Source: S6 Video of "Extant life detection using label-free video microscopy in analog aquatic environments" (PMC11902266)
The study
The authors use a field-portable digital holographic microscope (405 nm laser, no stain) to film water and ice samples from extreme sites. They ask whether active motion, shape and optical properties can serve as signs of life. Active motion means motion distinct from Brownian motion, fluid flow or buoyancy.

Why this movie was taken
It is the room-temperature control (22 ºC) of a warming series on natural, mixed water from a hot saline spring at the Salton Sea, California (pool at 39 ºC, pH 6.9, 3.4% NaCl). No organism was isolated. Single greyscale panel, probably an amplitude reconstruction (not stated for this file); there are no colour markers. In amplitude images chlorophyll absorbs the light and looks dark; fringes around objects are diffraction. Scale bar 20 µm. The number at top left runs from 0 to 69 over 70 frames; its unit is not given and it may be a frame index. Recording is at up to 15 frames per second, but the real interval here is not stated.

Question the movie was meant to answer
Does anything in the sample move at this temperature, and if so, is the motion active or passive?

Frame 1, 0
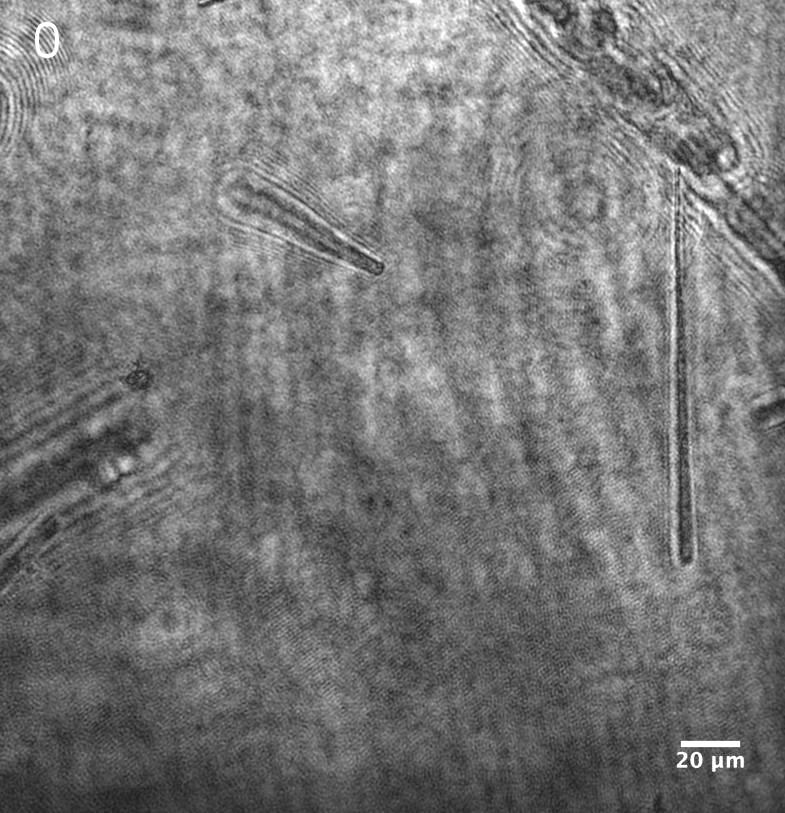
This is a mixed, unstained community from a hot saline spring, and the main candidates for life are long, unbranched filaments, probably gliding cyanobacteria of the *Oscillatoria* type, although needle-shaped diatoms could look similar. The straight filament is about 135 µm long, with a smooth outline and a blunt, rounded end. It looks roughly 5 µm wide at its free end but narrower beside the broad body, probably because the filament tilts and its free end is out of focus, so its true width is uncertain. Its dark interior fits chlorophyll absorbing the 405 nm light, but refraction at its edges could also contribute. A shorter one, just under 60 µm long in projection, is sharp at one end and blurred and fringed at the other, so it probably tilts too. Broader, irregular bodies beside the long filament and at the opposite side of the field could be cell bundles, larger algae or mineral-laden debris.

In other work, such cyanobacteria glide along their long axis over surfaces and secrete slime; how they push is still debated, with type IV pili favoured for some species [PMC12956854, PMC11178357]. In raphid diatoms the prevailing model is an actin–myosin drive acting through adhesive strands [PMC11420354]. Neither needs flagella. At 22 ºC these organisms are 17 ºC below their pool, so motility may be slowed. The test is whether one filament moves independently of its neighbours, because flow should carry nearby free objects together. This single frame establishes cell-like shape only; motion and viability are still unknown.

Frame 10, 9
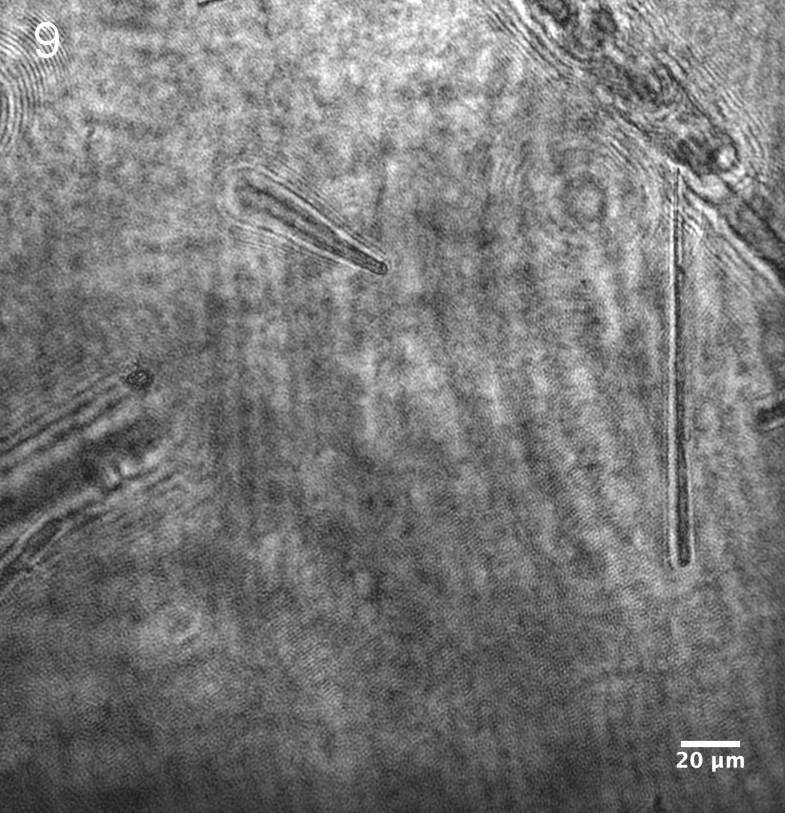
A weak current is carrying the free objects, and none of the filaments is clearly gliding yet. The clearest tracer is the faint round body below the bundle, which moves about 2.5 µm from the bundle's side toward the long filament. The bundle shifts about as far and moves sideways as well as forward, which is drift rather than gliding along its axis. The fragment at the field edge moves 1–2 µm in a similar direction.

The long filament does not travel along its axis: it moves sideways by less than about 1 µm, while its other end stays beside the broad body, which holds its place. It may be tethered there, perhaps by slime, though simple overlap in projection would look the same.

The short filament's sharp end shifts by only about 1 µm, while its blurred end moves more, so its projected length shortens slightly. The whole filament is probably steepening through the depth of the sample; a lengthwise glide should carry both ends along the axis together.

Depth and attachment alter how flow moves each object, so unequal steps do not prove propulsion. Stillness also would not show that the cells are dead.

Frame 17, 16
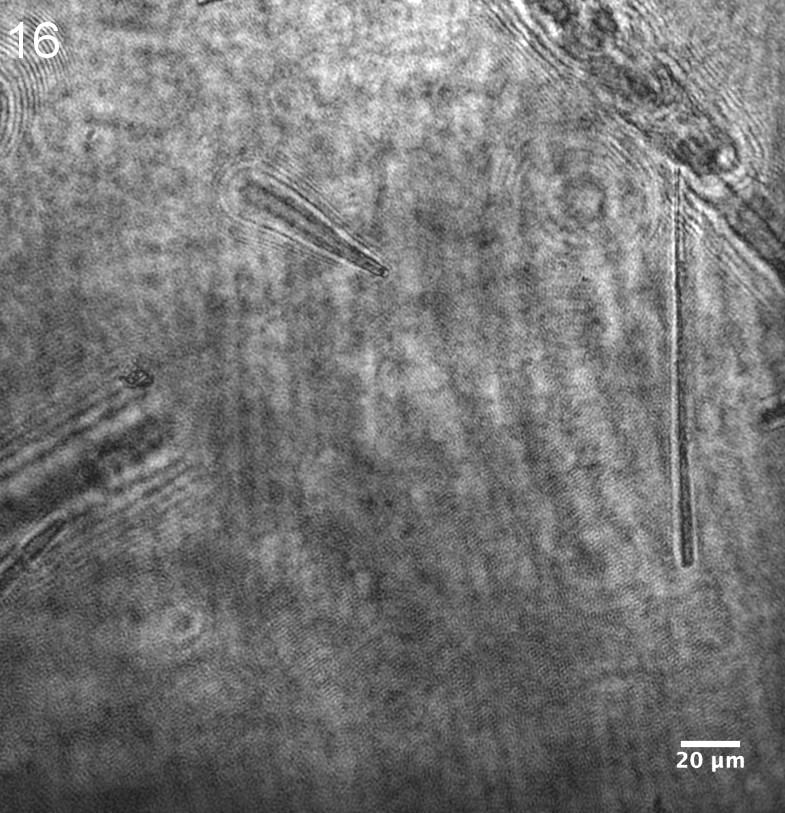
The free objects are still drifting together, and no filament shows clear propulsion of its own. The long filament's free part swings sideways by about a micrometre, toward the side the free objects drift to, while its other end stays beside the broad body. That is pivoting, as expected of a tethered rod in weak flow, and differs from gliding along its axis.

The short filament is the harder case. Its sharp end advances about 1.5 µm, roughly along its own axis, and the blurred end follows somewhat, so slow gliding is possible. However, the edge fragment and the faint round body below the bundle also move about a micrometre toward the same side, which makes shared drift more likely. The short filament also turns by a few degrees in the plane, which a current that varies across its length could do.

The bundle's bright and dark bands travel with it, about 2 µm along its axis and a little over 1 µm across it. That combined step points the way the round body moves, so drift explains it without sliding between filaments. The broad body beside the long filament does not move, so the whole field is not shifting; it is probably stuck to the chamber wall.

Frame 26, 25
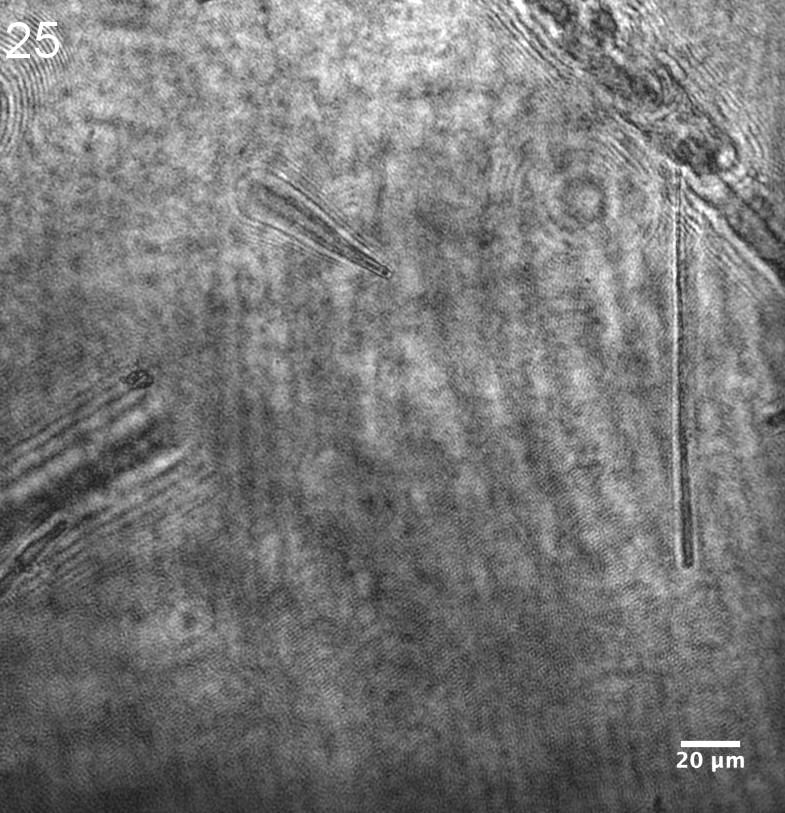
The free objects keep drifting passively, and the case for gliding by the short filament weakens. Its sharp end advances only about 1 µm, while the blurred end closes in by about 3 µm, so its projected length shortens again. A filament gliding along its axis should keep its length; this one is probably steepening through the depth of the sample as it drifts or settles. The faint round body moves about 3 µm and the edge fragment 1–2 µm toward the same side, gradually and without reversals, as expected in a shared weak current.

The bundle moves with them, about 2.5 µm along its axis and 1.5 µm across it. Its lower edge becomes brighter and more sharply fringed as it shifts, probably through a small change in depth or tilt, while the granular clump beside it stays exactly in place and is probably stuck.

The long filament's free end barely moves now, so its earlier swing has nearly stopped, perhaps because its attachment or the nearby wall resists the flow. A tiny body becomes visible against the filament's side and shifts 1–2 µm along it toward the broad body, across the general drift. It could be a small cell or particle on the filament; a focus change at the filament's edge might also produce this.

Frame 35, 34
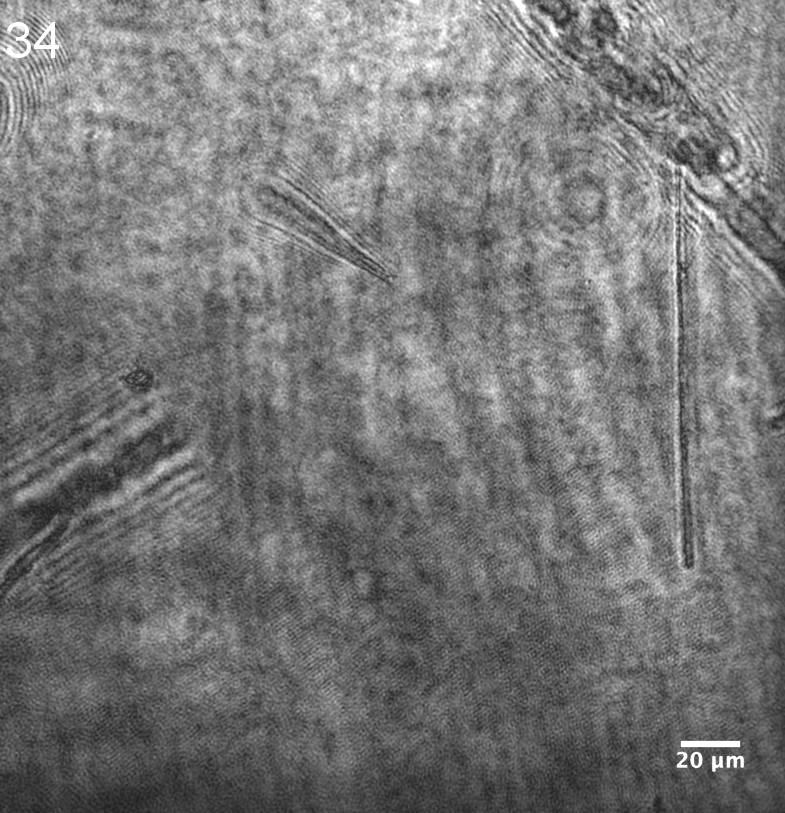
The free objects are still drifting passively, and some are changing depth. The round body below the bundle moves nearly 3 µm and loses its bright ring, and the bundle shifts about as far with it. The short filament's two ends each advance about 2 µm, so its projected length stays nearly constant, while its sharp tip becomes less crisp. It moved mostly as one piece this time: drift with a small depth change would do this, and slow gliding is not excluded, although it does not outrun the objects around it.

The long filament barely shifts sideways, which still fits attachment beside the broad body. The halo around its free half is slowly narrowing while the broad body looks unchanged, so focus has not changed everywhere; the free half is probably tilting into the focal plane.

The tiny body on the long filament's side moves another 1–2 µm toward the broad body. The drift runs across the filament, so it does not simply explain this.

The bundle's dark band and bright lower edge move about 2 µm along its axis and 2 µm across it. Sliding between filaments would not carry the whole pattern sideways, so drift fits best; the rearranging fringes suggest a small roll or depth change as well.

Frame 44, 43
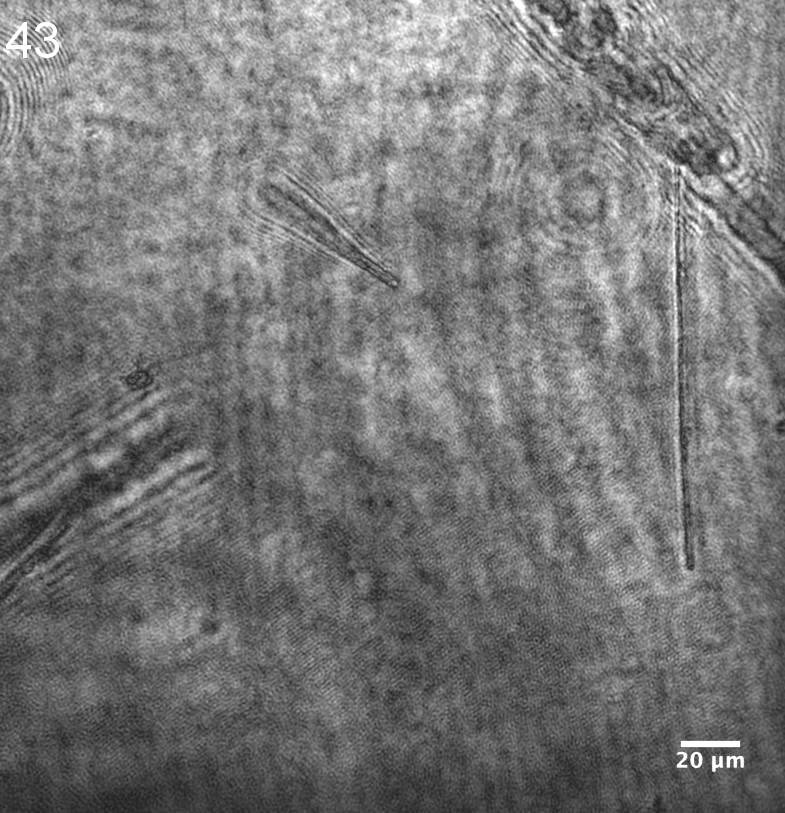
The free objects drift on together. The short filament moves mostly as one piece: both ends shift roughly 2 µm the same way, its projected length stays nearly constant, and its sharp tip becomes crisp again. Movement nearly along its own axis would fit slow gliding, but the edge fragment also drifts about 2 µm toward the same side and is leaving the field, so a shared current remains the simpler explanation.

The round body below the bundle moves more than 3 µm toward the same side and now looks like a small dark spot, so it is probably passing through focus as it drifts. It moves steadily and turns nowhere, as a passive tracer would. The bundle keeps pace, moving about 2 µm along its axis and 1.5 µm across it while its fringes rearrange, so drift explains it better than sliding between filaments.

The long filament ends this interval nearly where it began, but its sideways swing reverses partway: it stops following the drift and starts back. A tether pulling back or a local change in flow could do this; active bending is not excluded. The halo around its free half keeps narrowing, so that half is still coming into focus. The tiny body on its side almost stops.

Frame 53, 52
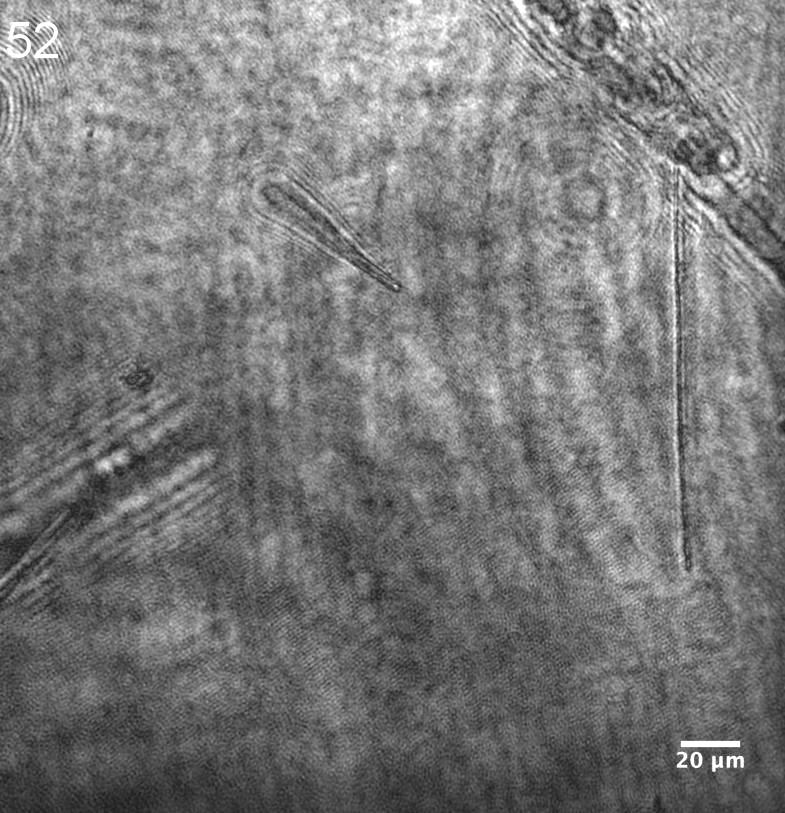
The free objects still move passively, in the plane as well as in depth. The round body below the bundle drifts more than 3 µm further while its dark spot weakens, so it is probably leaving focus as it is carried along. The bundle moves with it, about 2.5 µm along its axis and 2 µm across it. Neither takes a swimming path, and the stuck granular clump and broad body do not move, so the whole field is not shifting.

The short filament's sharp end advances about 1.5 µm, while its rounded end moves somewhat less and gains a clearer outline. Its projected length therefore grows slightly, arguing against both gliding as one rigid piece and continuous steepening; it is probably levelling a little or changing focus. It also moves less than the bundle and round body, perhaps because it lies nearer a wall.

In the bundle, a bright patch beside a dark grain emerges gradually and travels with the rest, and thin strands at the field edge separate more clearly. These strands move much less than the bundle and are sharp where it is blurred, so they are probably a separate filament at another depth. The long filament's shaft shifts back by less than 1 µm, consistent with tethering.

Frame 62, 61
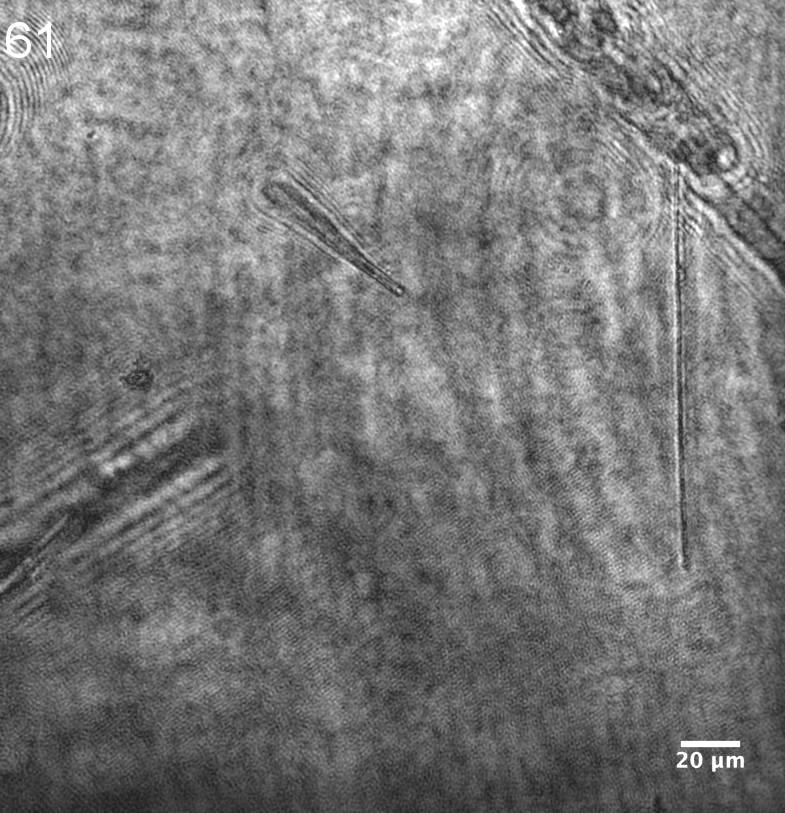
The free objects are still drifting without clear propulsion, while the long filament continues its return swing. Its free end moves gradually sideways by about 1 µm, while its other end stays beside the broad body. This supports pivoting around an attachment rather than gliding. The return runs against the drift of the round body, bundle and short filament, so one uniform current cannot explain both; flow that differs with depth, or recoil of a bent tether, probably could. Active bending is not excluded.

The short filament's sharp end advances nearly 2 µm, whereas its rounded end barely moves and gains a cleaner outline. Its projected length increases again, which strengthens the case for levelling or a focus change over rigid gliding.

The round body moves about 3 µm and the bundle a similar distance in nearly the same direction, about 2 µm along and 2 µm across its own axis. The bundle's bright patch stretches into a band as it goes. Shared drift with a small roll or depth change fits best.

The tiny body on the long filament's side is lost from view, so whether it moved on cannot be told. The filament's free half is now much narrower than before, which fits that half continuing to come into focus.

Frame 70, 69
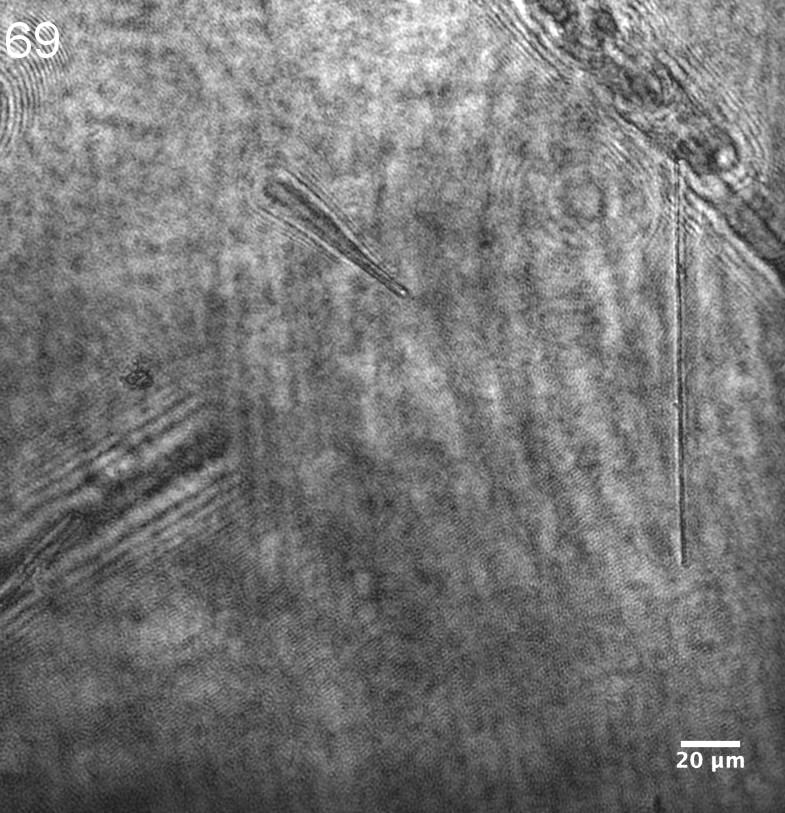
The bundle still travels as one unit with the current: it moves about 2 µm along its axis and nearly 2 µm across it, and the round body moves about 2 µm in nearly the same direction. This favours passive drift over sliding between its filaments. The granular clump beside it does not move and is probably stuck. The short filament's sharp end advances about 2 µm while its rounded end hardly moves, again fitting levelling or a focus change.

The long filament does something new: both ends shift about 1 µm along its axis toward the stationary broad body. The tether I inferred is therefore not rigid, if it exists. This could be slow gliding, but a slack attachment, depth-dependent flow or a focus change at its tips is also possible.

A tiny dark body now stands out on the opposite edge of the long filament from the one seen earlier, nearer the broad body, and moves about 2 µm further that way within this interval. It may be the same body having crossed the filament, though the link was not visible. A small cell moving along the filament would explain it, as would a particle carried by the filament or by slime on it; the sideways drift alone would not.

Overall, most motion here is drift and depth change, and this tiny body is the best remaining candidate for active motion, unproven. None of this shows that the cells are dead.

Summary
This unstained hot-spring community contains filamentous or needle-shaped organisms, possibly cyanobacteria or pennate diatoms. Either could glide along its long axis without flagella, but currents and settling also move such cells. At clock 0 their shapes suggest life but show no motility. From then on a steady, weak current carries the free objects from the bundle's side toward the long filament. By 69 the faint round body below the bundle has moved about 21 µm, and the bundle almost the same distance in nearly the same direction. The edge fragment drifts out, with only a sliver left at 52–61. The short filament's sharp end travels about 12 µm, and the filament turns roughly 10° in the plane. The broad body and granular clump stay put, probably stuck. The long filament swings slightly with the current until about 40, then back, and slips about 1 µm along its axis after 60. The halo around its free half narrows to about half its width, so that half comes into focus.

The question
Partly answered. Objects do move at 22 ºC, and for the bundle and round body the motion is almost certainly passive: they differ in shape, yet share speed and direction, and the bundle moves nearly as far across its axis as along it, which gliding would not do. The short filament is unresolved. It moves about half as far as they do, mainly along its own axis while turning; drag near a wall or slow gliding could each do this. No free-swimming cell is visible, whereas the companion 30 ºC movie, described by its authors as showing motility, has small bodies crossing tens of micrometres while their neighbours stay nearly in place. Depth changes and the lack of a killed control limit the answer, the unknown frame interval prevents a reliable speed, and one field cannot show whether warming matters.

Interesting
1. A tiny body on the side of the long filament moves about 5 µm toward the broad body between about 21 and 51, across the current. It is then lost; a similar one appears on the filament's opposite edge near 63, still nearer the broad body, and keeps going that way. It could be a small cell moving along the filament, or a particle carried by filament rotation or slime. In other work, many gliding filamentous cyanobacteria turn like a corkscrew about their axis [PMC12956854]. A focus effect is also possible; confidence is low. Refocusing each hologram through depth and repeating with killed cells would test this.

2. The long filament narrows mostly in its free half, while the part beside the broad body was narrow from the start. That pattern fits tilting into focus better than a flattened cell rolling. Chlorophyll fluorescence plus silica staining would help identify the cell.

3. The long filament's sideways swing reverses near 40 although the free objects keep drifting one way, and it later slips along its axis. This could reflect a flexible slime tether, active bending or slow gliding; confidence is low. Slime staining, controlled flow and fixed cells would distinguish them.

